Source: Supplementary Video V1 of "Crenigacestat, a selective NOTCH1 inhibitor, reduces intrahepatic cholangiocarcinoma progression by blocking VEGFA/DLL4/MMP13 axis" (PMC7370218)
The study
The authors test LY3039478, a gamma-secretase inhibitor that blocks Notch signalling, in bile duct cancer cell lines and in mice carrying a patient-derived tumour. They also ask whether it affects angiogenesis, using cultured endothelial cells.

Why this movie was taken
It is one of four movies (V1-4) of an in vitro angiogenesis assay. Human umbilical vein endothelial cells (HUVECs) were seeded in pure Matrigel, 14,000 per well, with DMSO (control), LY3039478, recombinant MMP13 (a matrix-degrading enzyme, 50 ng/ml), or LY3039478 plus MMP13. The caption does not give the condition; from the order in the methods this is probably the DMSO control, but that is unsure. Single panel, inverted bright-field microscope, 4x magnification, no fluorescent marker, 37 °C and 5% CO2. The methods say the assay was followed in time lapse for 10 h; the frame interval is not given, and no clock or scale bar is visible in the frames provided.

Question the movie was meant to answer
How do the position, shape and arrangement of the endothelial cells change, if at all, over the recording in this condition?

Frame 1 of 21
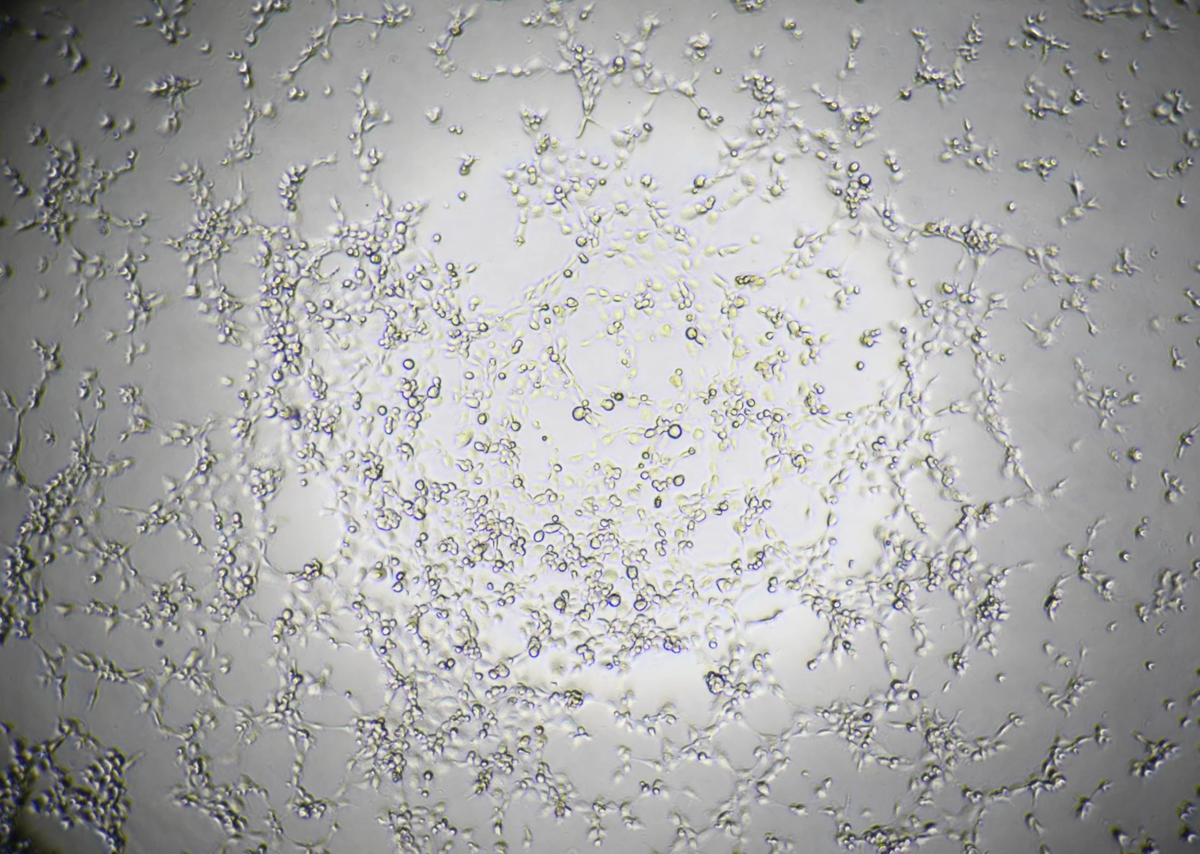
Human umbilical vein endothelial cells on Matrigel, a laminin- and collagen IV-rich basement membrane gel, are here in the early stage of building a capillary-like network. In this assay generally, the cells bind the matrix through integrins, stop spreading as a sheet, pull on the gel with actomyosin, and follow the resulting tension and aligned fibres toward one another. VE-cadherin junctions then join them into cords around cell-free meshes. In time-lapse of these cells elsewhere, cords formed mainly by stretching and by joining filopodia-like extensions, with little division or long-range migration (PMC3013101). Notch signalling tunes endothelial behaviour and MMP13 cuts matrix, so the study asks whether blocking one or adding the other alters this assembly; this well is probably the DMSO control.

The cells have already moved past simple attachment. Away from the centre, many are elongated or spiky and joined in short chains and small clumps, with thin processes reaching into bare gel, but most chains end blindly and few meshes are closed. In the crowded centre, many cells are still round and refractile, so probably loosely attached, unspread or dying, among flatter, paler cells, some of which may only look faint because they lie out of focus. Cell-free gaps beside this crowd suggest that cells have begun gathering, although uneven seeding could also leave them.

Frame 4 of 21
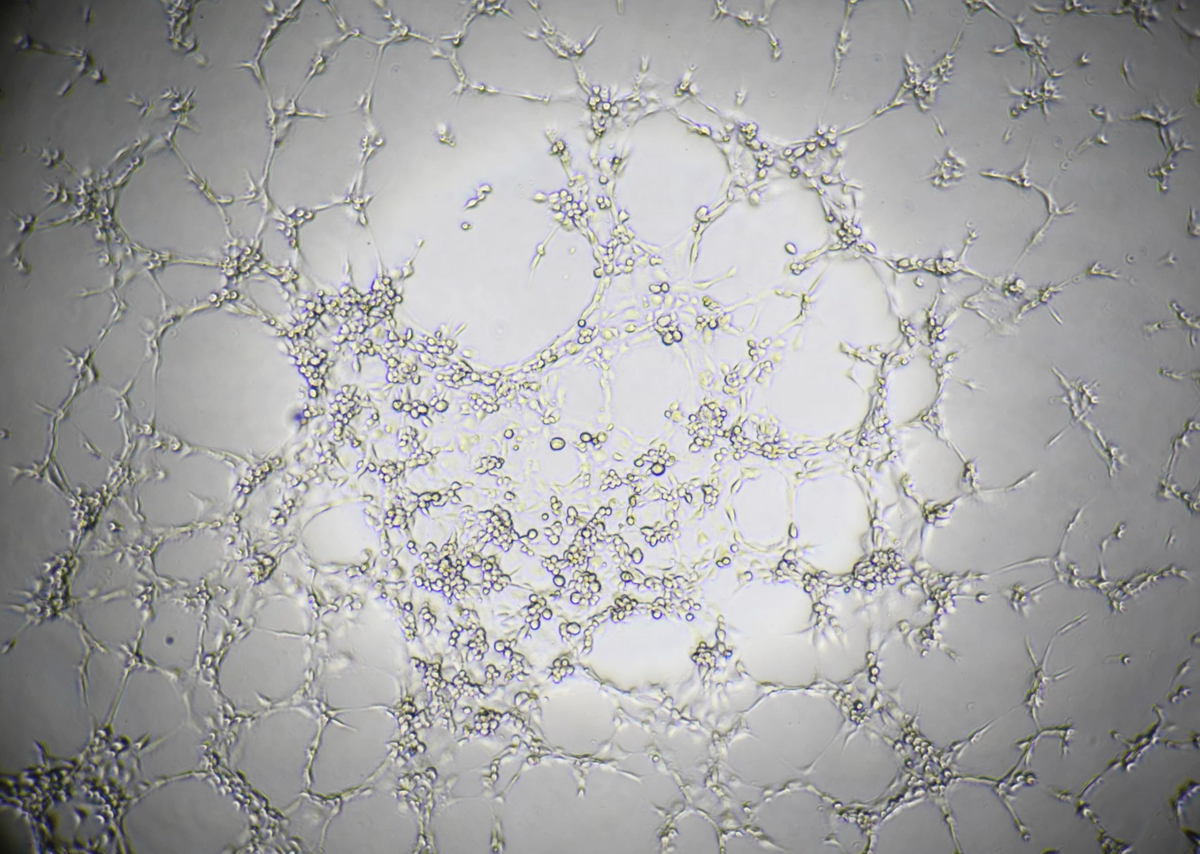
The endothelial cells have linked their short chains into a branched network, most rapidly up to about frame 3 and with smaller adjustments after. On the left and lower sides, stretched cells now bridge neighbouring clumps, which act as nodes, and close many meshes. If the 21 frames span the 10 h assay, this took roughly an hour and a half, which fits migration and reshaping better than division.

Above the crowded centre, cells have withdrawn from the gel and lined up in a cord around a widening gap. Its smooth, curved edge suggests actomyosin tension carried across cell junctions, and its growth shows that active gathering, not just uneven seeding, clears these spaces. In the crowd itself, many round cells have joined compact clusters, so they are not simply inert or dying, although cell–cell adhesion there seems to outpace spreading. On the sparse right side, small spiky groups remain isolated, probably too far apart to connect yet.

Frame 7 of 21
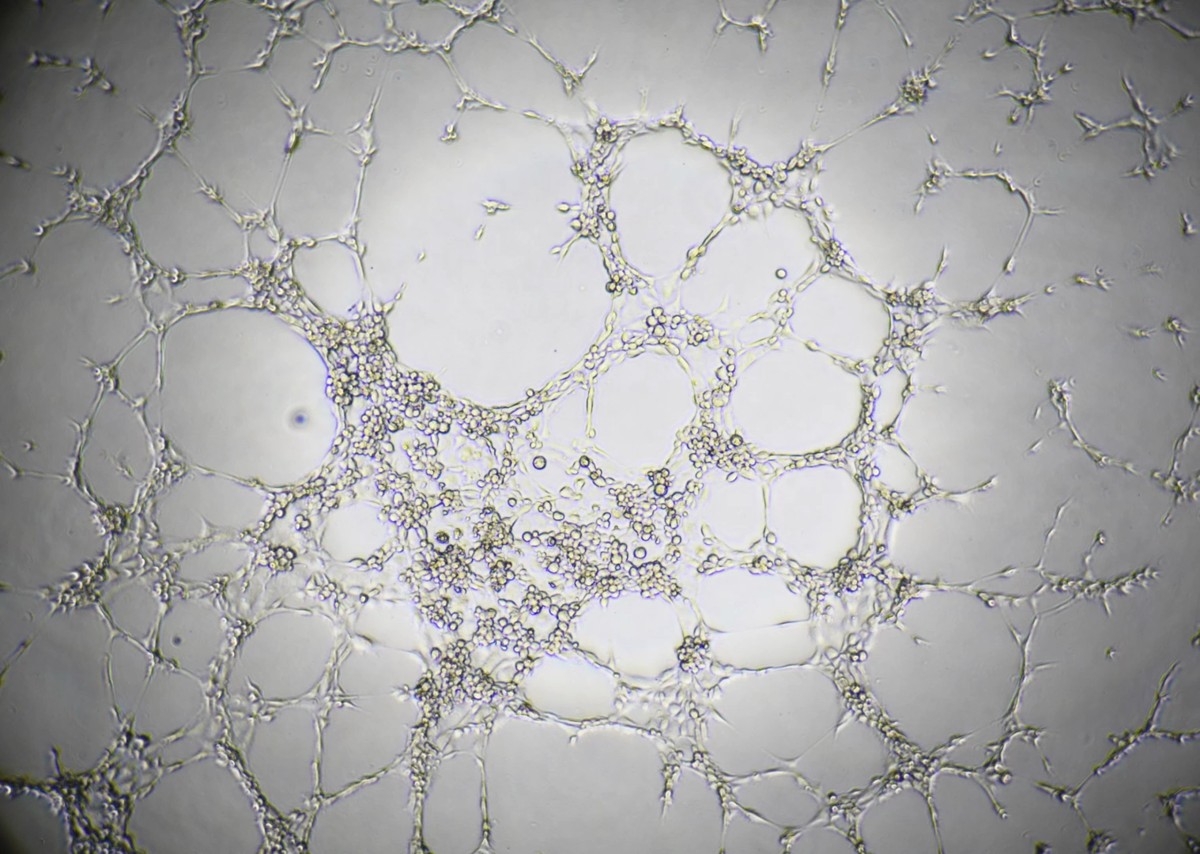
The endothelial cells are now consolidating their network: loose cells are being drawn into fewer, denser cords and nodes. Around the crowd, pale, scattered cells have left the gel to join neighbouring borders, leaving rounded, nearly clean meshes, most clearly just below the large upper gap and to its right. Rounding suggests that cords linked by cell–cell junctions are pulling against one another and the gel, with actomyosin the probable motor. Cells also subdivide spaces: above and right of the crowd, stubs from opposite borders have met as a new cord across one large mesh, forming two.

The crowd itself is contracting steadily. Its left margin has withdrawn, opening bare gel beside its former edge, and its round cells have merged into larger clusters without spreading, so adhesion still dominates there. Tiny specks in the bare meshes also creep toward the crowd, at roughly a quarter of the speed of the cords, so the cells are probably hauling the gel inward as well as moving over it. Contraction, migration and compaction explain the gathering without division. On the sparse right side, one clump has stretched to a nearby chain, but others remain separate, consistent with connection being limited by distance. Whether the cords contain lumens cannot be judged here.

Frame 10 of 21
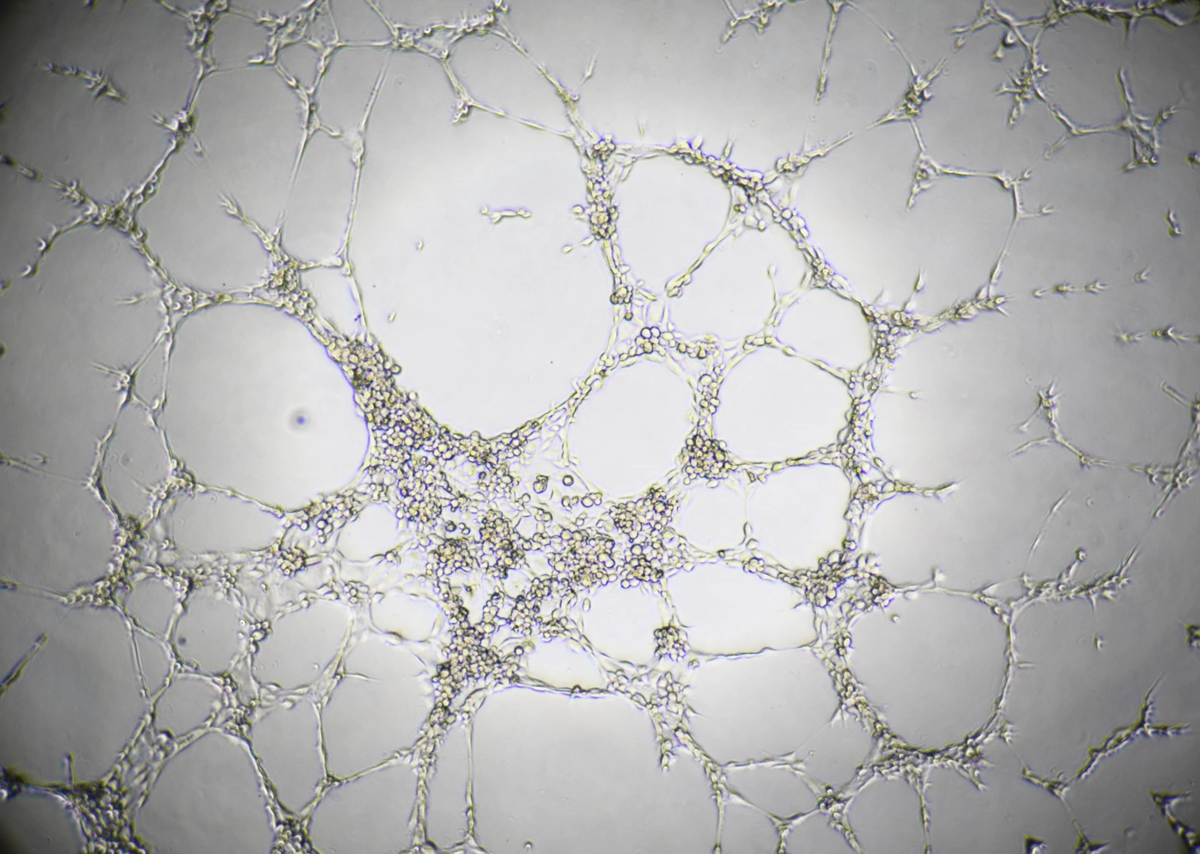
The endothelial cells are now remodelling a connected network, shortening and merging cords while making and losing a few late links. The crowd keeps contracting: its left margin has withdrawn further, and the upper gap has pushed into it as round cells packed into a thick band along that border. Just below and to the right, scattered groups have compacted into knots, probably through cadherin adhesion and actomyosin pull, leaving only a few unspread cells loose between them.

Tension also appears to be redrawing the meshes. On the right flank, small loops have collapsed into one cord, and an older thin strand that separates two meshes just right of the crowd has become thinner and shifted toward the crowd. Specks in the bare gel continue to drift that way too, supporting a pull transmitted through the matrix.

On the upper right, a curved chain joined its neighbours at both ends and closed a wide mesh by frames 8–9, so sparse cells can bridge long gaps and distance seems to delay connection rather than prevent it. The closure was short-lived: by frame 10 the long cord on its crowd-facing side has pulled apart into two tapering ends, with at most a faint thread between them. Probably contraction at both nodes drew its few cells back. Other groups remain isolated.

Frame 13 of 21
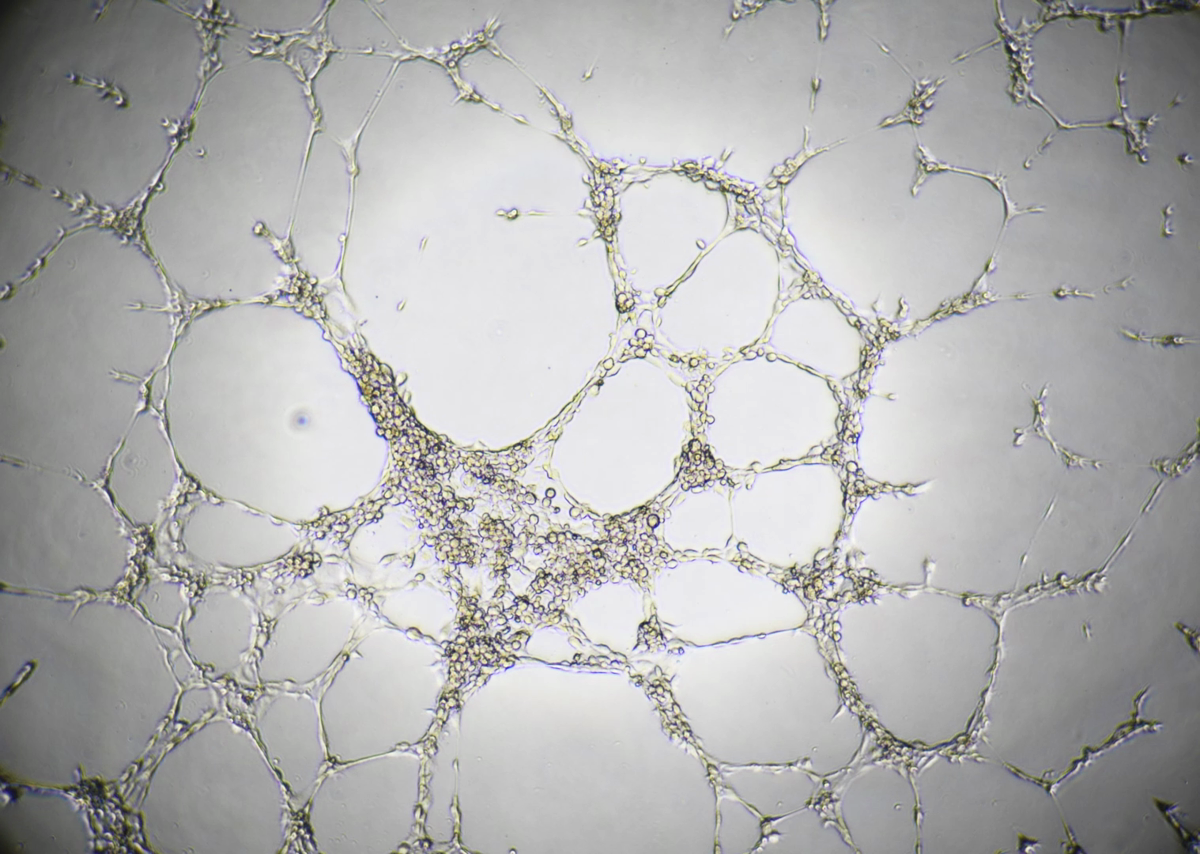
The endothelial network is now pruning weak links while making new ones, so total connection changes less than its layout. On the upper right, the wide mesh has not re-formed its lost side: the two tapering ends stay apart, joined only by a very fine thread. The thread may be a retraction fibre or a drawn strand of gel left when the cells pulled back. On the right, the clump that had joined a chain likewise shrinks away, leaving a thread.

Elsewhere cells succeed. Above and right of the crowd, a blind-ended cord has reached the opposite border, closing its mesh. On the sparse right side, cells have bridged another long gap, and the lower-right chain, stretched toward a clump on its other side as well, has sent a process to the network.

The crowd keeps contracting: its left margin retreats a little further, and the mesh to its upper right bulges into it. Its clusters are merging into a denser mass with fewer loose cells, yet most cells stay round. On the left flank, two neighbouring strands have drawn together where they meet, consistent with cadherin zippering.

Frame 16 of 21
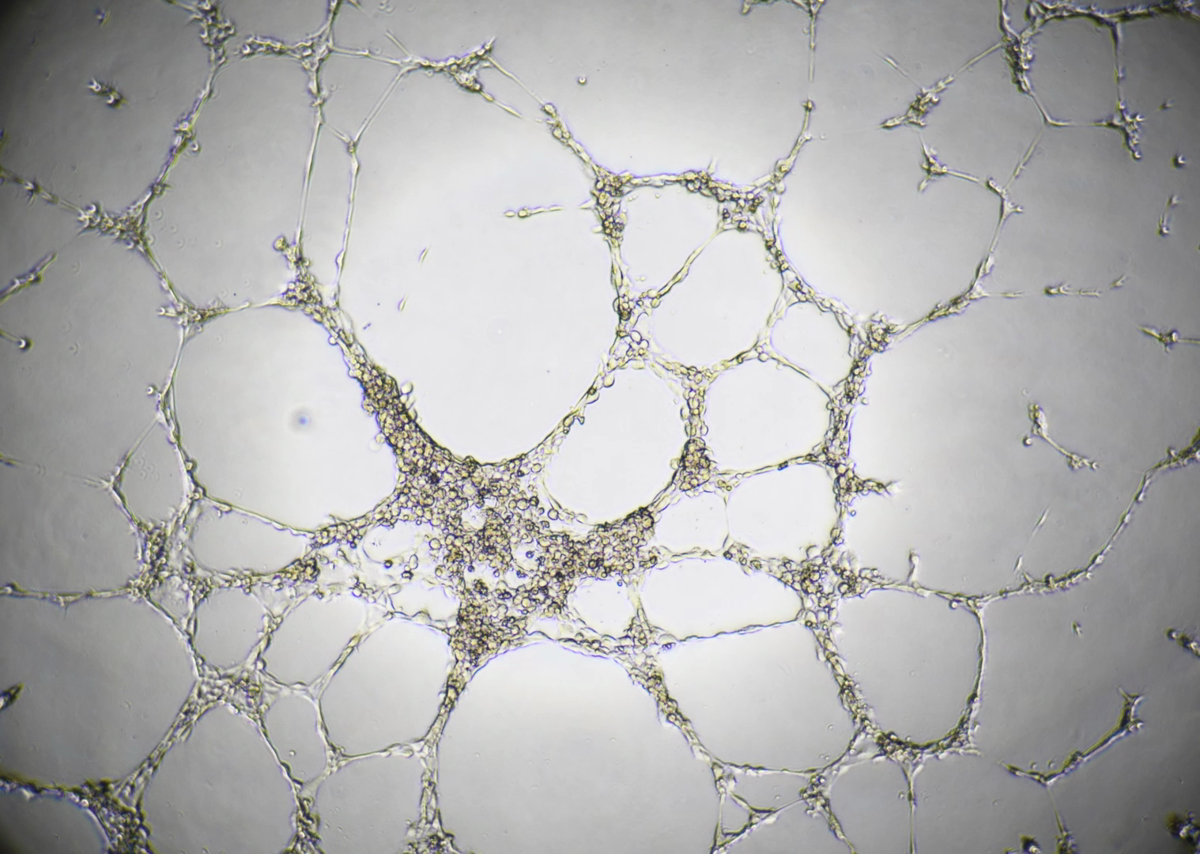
The endothelial network is still coarsening: cells are pulling narrow loops shut while the broad meshes persist. In the crowd, round clusters that were separate have fused into one nearly continuous mass around a few small holes, filling the pale area beneath its upper band. Its lower cord has been drawn up against it, shrinking the small loop between them and enlarging the mesh below. Just below the crowd, the thinner of two parallel strands emptied to a thread as its cells drew toward its ends, and by frame 16 it lies against its thicker neighbour as one cord. The left-flank junction has moved further along its strands, supporting cadherin zippering under actomyosin tension.

Outlying links still turn over. Above and right of the crowd, a thin chain reached the network by frame 14, although a nearly cell-free stretch remains in it. On the upper right, a clump keeps a fine process to its neighbour, and by frame 16 a cell has bridged the curved chain to the loop beyond it. On the far left a strand has thinned to a faint thread, and the lower-right chain also holds the network only by a thread.

More single round cells now lie left of the crowd and bulge from cords, possibly weakening adhesion or early death, though focus could contribute.

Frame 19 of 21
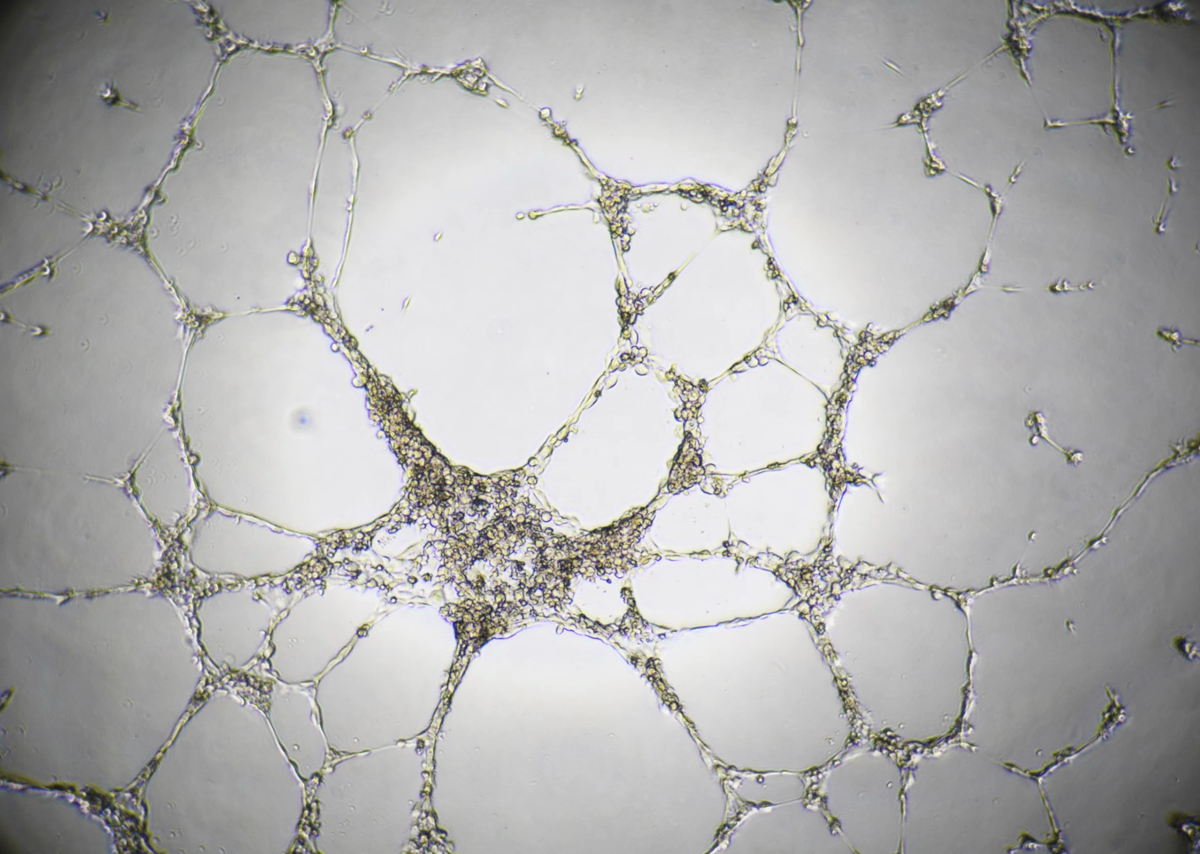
The endothelial network is still coarsening, and its thin links are losing cells faster than new ones form. The diagonal cord that bridged a mesh above and right of the crowd has had its cells draw back toward its lower end, leaving only a fine process to the upper border. Just right of the crowd, a strand has thinned to a bare thread that still spans the gap, so attachment can outlast the cell body. A short link below it has come off the crowd's edge and shortened into a blunt knob, so neighbouring spaces merge there. On the upper right, the bridge made by frame 16 between the curved chain and the loop beyond it had parted by frame 18. These cell-poor ties probably fail as contraction exceeds their junction or matrix grip; the thick cords persist.

The crowd itself keeps compacting: its small holes are nearly filled and its lower tip has drawn upward, enlarging the mesh below. Its cells remain mostly round.

Some joining continues, as a loose group in the large upper gap had attached to the neighbouring cord as a side branch by frame 18. On the sparse right, an isolated clump has shortened rather than extended, so it looks less likely to connect.

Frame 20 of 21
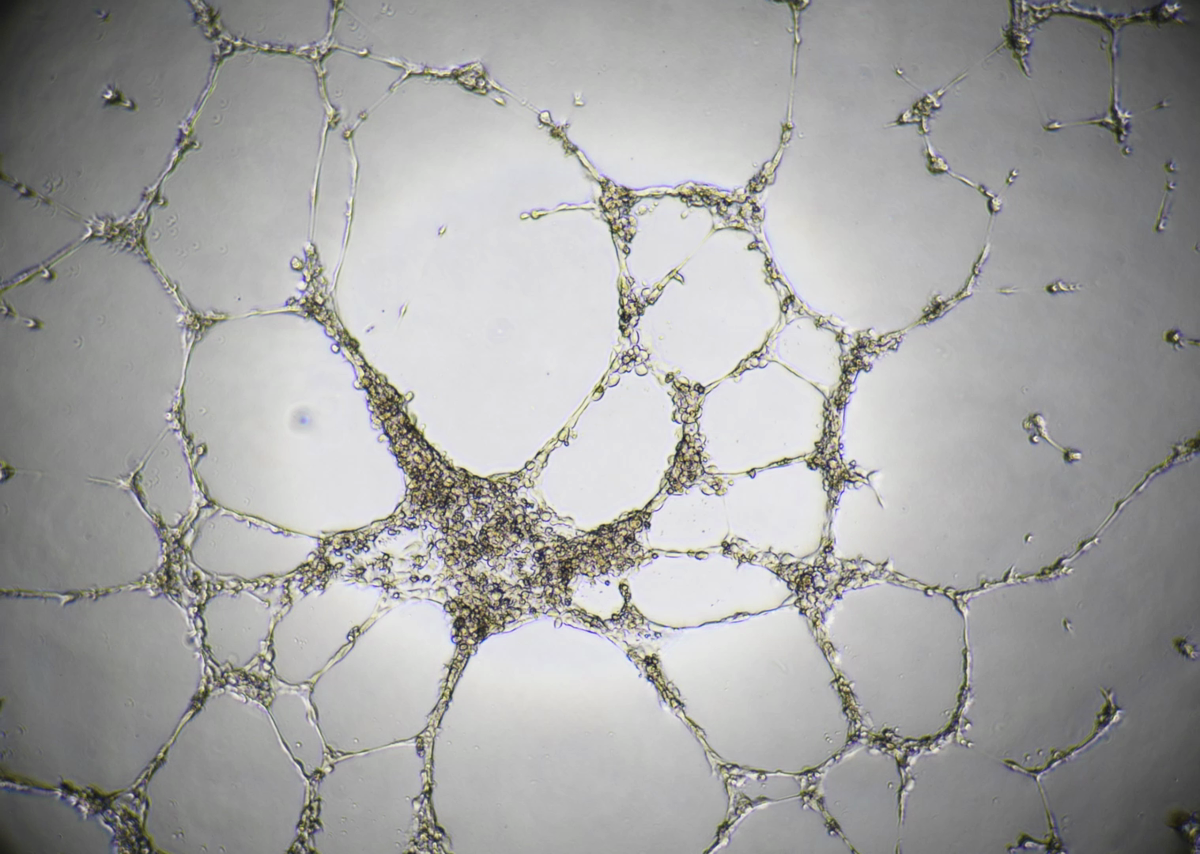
The endothelial network is now changing slowly at its core, while its poorly anchored cells retract. The main cords and broad meshes still creep, but at only about a quarter of the starting pace, so tension across their junctions is probably approaching balance with grip on the gel. At the edges, weakly attached cells shorten. On the upper right, a spiky side cell has drawn up into a round one, and a lone cell farther down has pulled in its process. On the far left, cells of a parted strand have shrunk to a knob. Without a partner to hold tension, such processes probably collapse, though early cell death could also round them.

Fine threads still hold elsewhere. The lower-right chain keeps its thread to the network, and the stalk above the crowd still reaches the upper border by a thinning process, while one of its cells has rounded and bulges from its side.

In the crowd, still mostly round cells keep filling the last pale gaps, only slowly.

